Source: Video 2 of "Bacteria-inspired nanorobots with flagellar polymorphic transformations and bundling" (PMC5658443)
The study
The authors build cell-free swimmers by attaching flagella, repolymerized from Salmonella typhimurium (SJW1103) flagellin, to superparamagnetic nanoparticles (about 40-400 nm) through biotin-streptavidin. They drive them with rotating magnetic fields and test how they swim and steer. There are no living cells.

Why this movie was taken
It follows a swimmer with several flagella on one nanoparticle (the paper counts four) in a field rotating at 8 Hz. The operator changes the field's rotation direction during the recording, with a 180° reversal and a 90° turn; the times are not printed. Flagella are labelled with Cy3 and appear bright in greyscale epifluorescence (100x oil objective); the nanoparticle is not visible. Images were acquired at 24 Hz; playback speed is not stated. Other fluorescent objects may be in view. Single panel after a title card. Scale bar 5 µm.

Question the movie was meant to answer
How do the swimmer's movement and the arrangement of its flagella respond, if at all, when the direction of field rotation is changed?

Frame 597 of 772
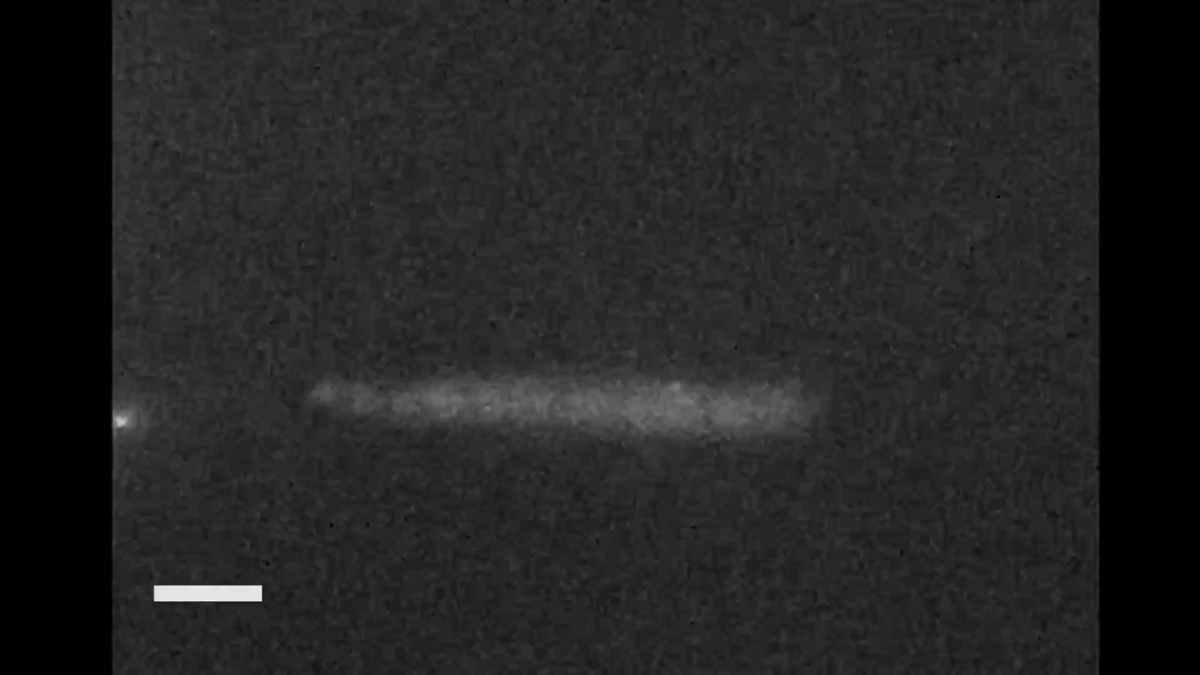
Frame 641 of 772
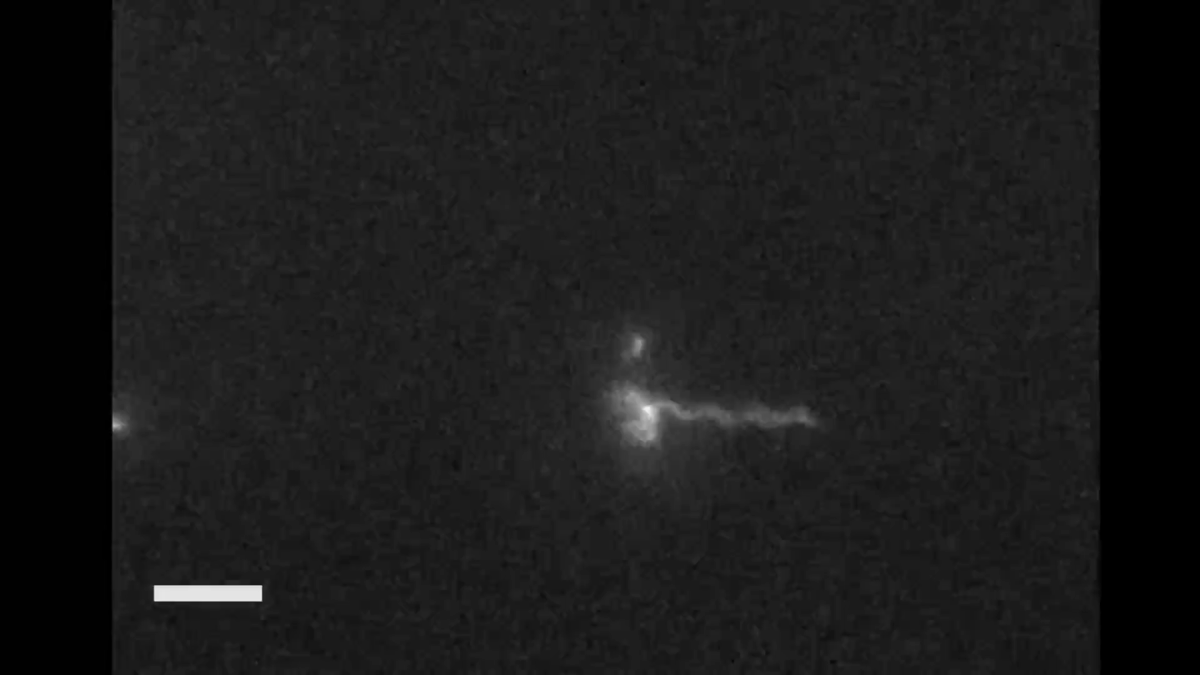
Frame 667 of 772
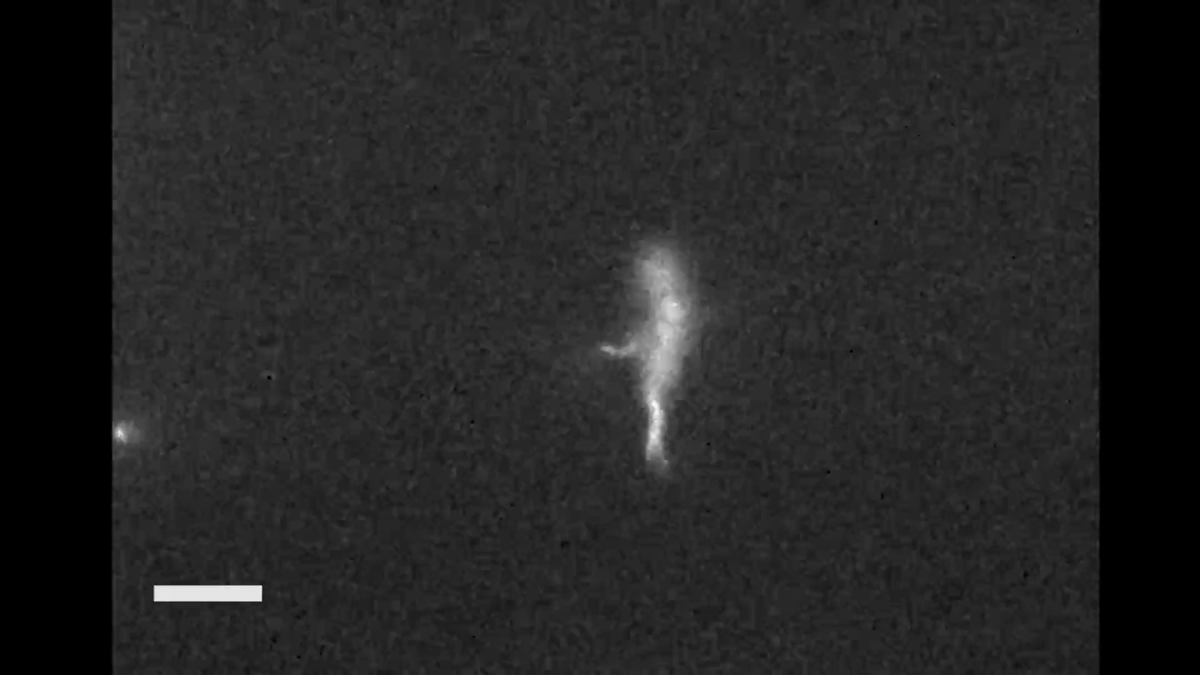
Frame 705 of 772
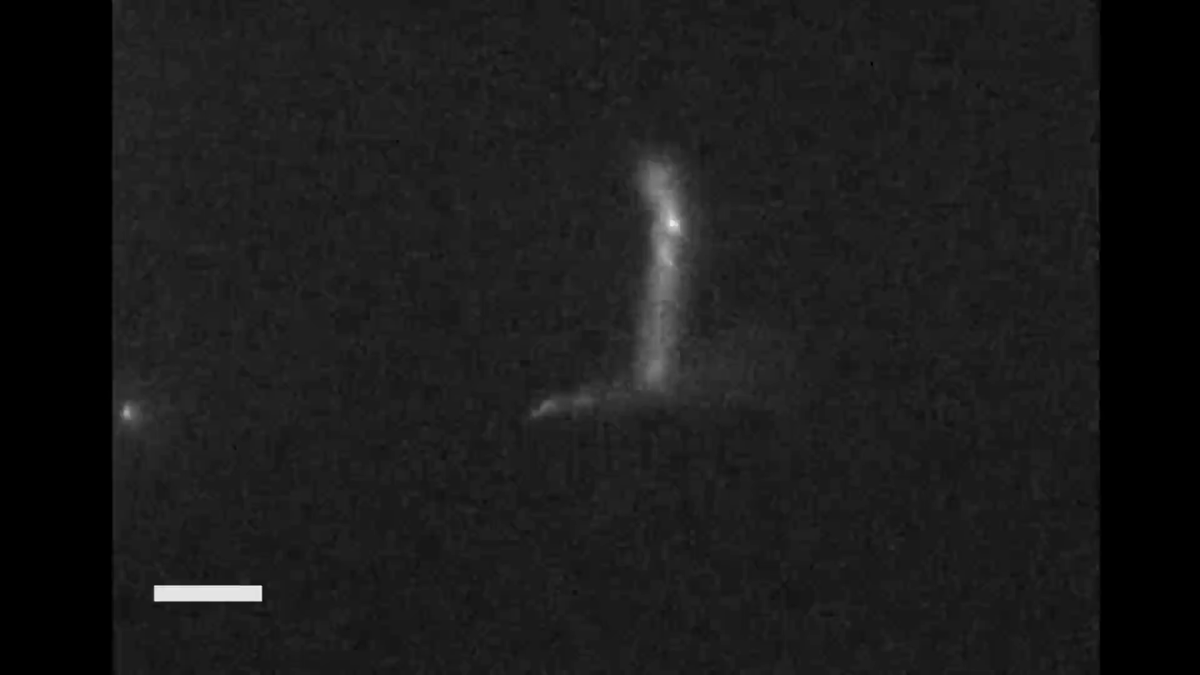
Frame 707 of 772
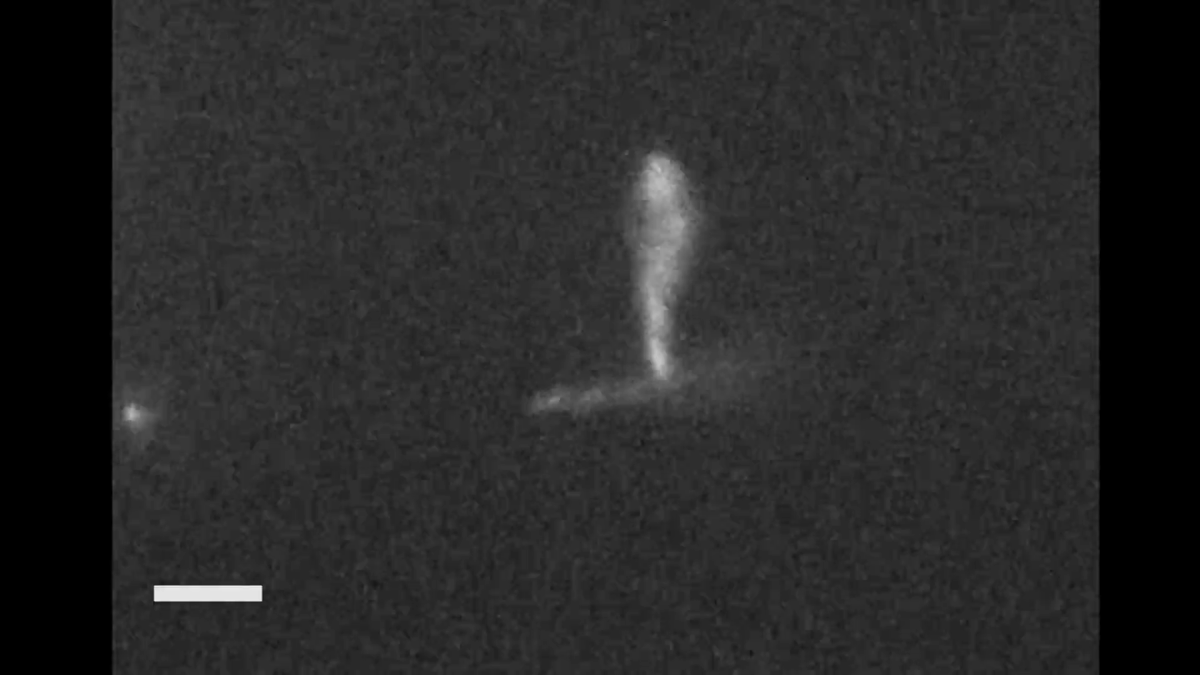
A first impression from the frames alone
At the 90° turn the two arms reorient one after the other and end on the same, trailing side. Frames: at 617 the swimmer is a chain about 23 µm long. By 639-641 the arm trailing during that run has collapsed into a bright knot and haze, while the other arm, about 8 µm long and crisply rippled, still lies along the old axis. By 661 that arm has swung to point away from the new heading, and visible length stays near 10-11 µm to the end. A rigid rod turned by the field would keep one arm ahead and one behind. Inference: the particle junction hinges, the arms are recruited in sequence, and drag sweeps both rearward, turning a two-ended swimmer into one led by the particle with a bundle behind. The authors already report bundling at the 90° change. The sequential, asymmetric folding is the part worth studying.

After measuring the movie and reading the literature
Two-ended swimmer folds one arm at a time
In the one swimmer filmed, a 90-degree turn of the magnetic field made its two opposite flagellar arms leave the old axis one after the other and merge into one bundle, a fold the authors already show in their Figure 4b.

Two checks weaken my first reading, and they come first. A ring of filament at the front of the finished bundle beats its controls in only 3 of 53 frames. And brightness does not settle whether every flagellum was kept: after removing a second filament's share, the bundle has 0.84-0.89 of the earlier flux, between the 1.0 expected with none lost and the 0.77 with one lost.

What is seen, once, in one swimmer, is this. A straight chain about 24 µm long, with flagella on both sides of an invisible particle, breaks its line between frames 635 and 637 at the 90-degree turn. The half that was trailing becomes a bowed haze, then a knot with a halo at 639-641. The other half stays sharp on the old axis until about 645 and reaches the new axis by about 653. One object of 10-12 µm then swims on. The reader's order of events is right.

The reader's wording needs narrowing. 'Collapsed' is not shown: a filament tipped along the optical axis makes the same knot, as the curly steering swimmer does, though the normal one did not in the frames sampled (1 of 2). A second filament lies in the scene, tracked as a spot before the turn and free by 755; the link crosses bright overlap. Its brightness is 0.213-0.236 of the bundle's in 5 of 5 frames, nearer the 0.26 for four flagella than the 0.33 for three, if labelling is equal. 'Both arms trailing' is not secured: a bright segment lies ahead of the corner at 643-645, and flux peaks 3-4 µm behind the front.

Cause is untested. Hinge at the attachment, bending of the filament and wrapping cannot be told apart without a visible particle, and one event cannot give a rule for which arm goes first. Even the duration is uncertain about 3-fold, because the paper's speeds and its figure numbering imply different time bases.

The fold is in the source paper. Figure 4b shows smear, knot plus remaining arm, L and bundle, and the text discusses buckling, bending force, attachment rotation and wrapping. Figure S3 could not be opened; only its caption was read. Gathering of filaments by an elastohydrodynamic instability is modelled in PMC6048115, and flipped or wrapped bundles occur in two-ended bacteria in PMC6158295. What remains is a clearer description of an event already published.

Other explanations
1. Whole chain merely tilted along the optical axis. FOR: gives a knot and halo, as in 1 of 2 single-flagellum swimmers judged. AGAINST: the right arm is sharp and in-plane in the same frames; length stays 10-12 µm to 771. As the whole explanation 0.05; as part of the knot 0.7.
2. One flagellum shed, the second filament being it. FOR: it emerges beside the fold; scaled flux falls to 0.84-0.89. AGAINST: a spot is there before the turn, total flux rises about 9-11% when the spot is in view, and the same-frame ratio fits four better. The spot-to-filament link crosses bright overlap at 643-651. 0.2.
3. Filament loops round or stays ahead of the particle. FOR: ring above controls in 3 of 53 frames, flux peak 3-4 µm back, segment ahead at 643-645. AGAINST: 50 of 53 frames fail the ring test; many are blurred. 0.3; compatible with bundling.
4. Splice or display artefact. The gain flickers and one frame repeats, but positions are continuous. 0.03.
5. Arm order set by trailing versus leading position. 1 event; inseparable from chance, unequal arms or field phase.

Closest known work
Nearest: PMC5658443, the source (opened), same event in Fig 4b. What is left as new is only the wording of the arm order and a tentative loop at the front. PMC6048115 (opened): model in which filaments gather behind the body when the hook is soft enough, including a simplified two-filament case; differs in having hooks and separate motors. PMC6158295 (opened): two-ended Helicobacter suis with one bundle extended and the other flipped back and wrapped; differs in being living cells. PMC9021275 (opened): buckling and wrapping of polar flagella in a model. PMC5711944, PMC6126814, PMC8571375: search abstracts only, not opened.

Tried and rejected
Ring persistence: failed (3 of 53 frames above controls); the best-fit diameters sit at the search limit (0.8 µm), so the 1.5 µm outer width is by eye. Transverse-peak ring test: mixed. Absolute flux across the turn: 0.84-0.89, undecided, sensitive to the assumed background offset. Spatial distortion: title cards match in size across three movies, so the frame was taken as isotropic. Particle position: the crank at x 685 is 34 px right of the chain midpoint, which unequal arms could explain. Rotation phase at 8 Hz: not attempted, since only every second frame was decoded and the time base is inconsistent.

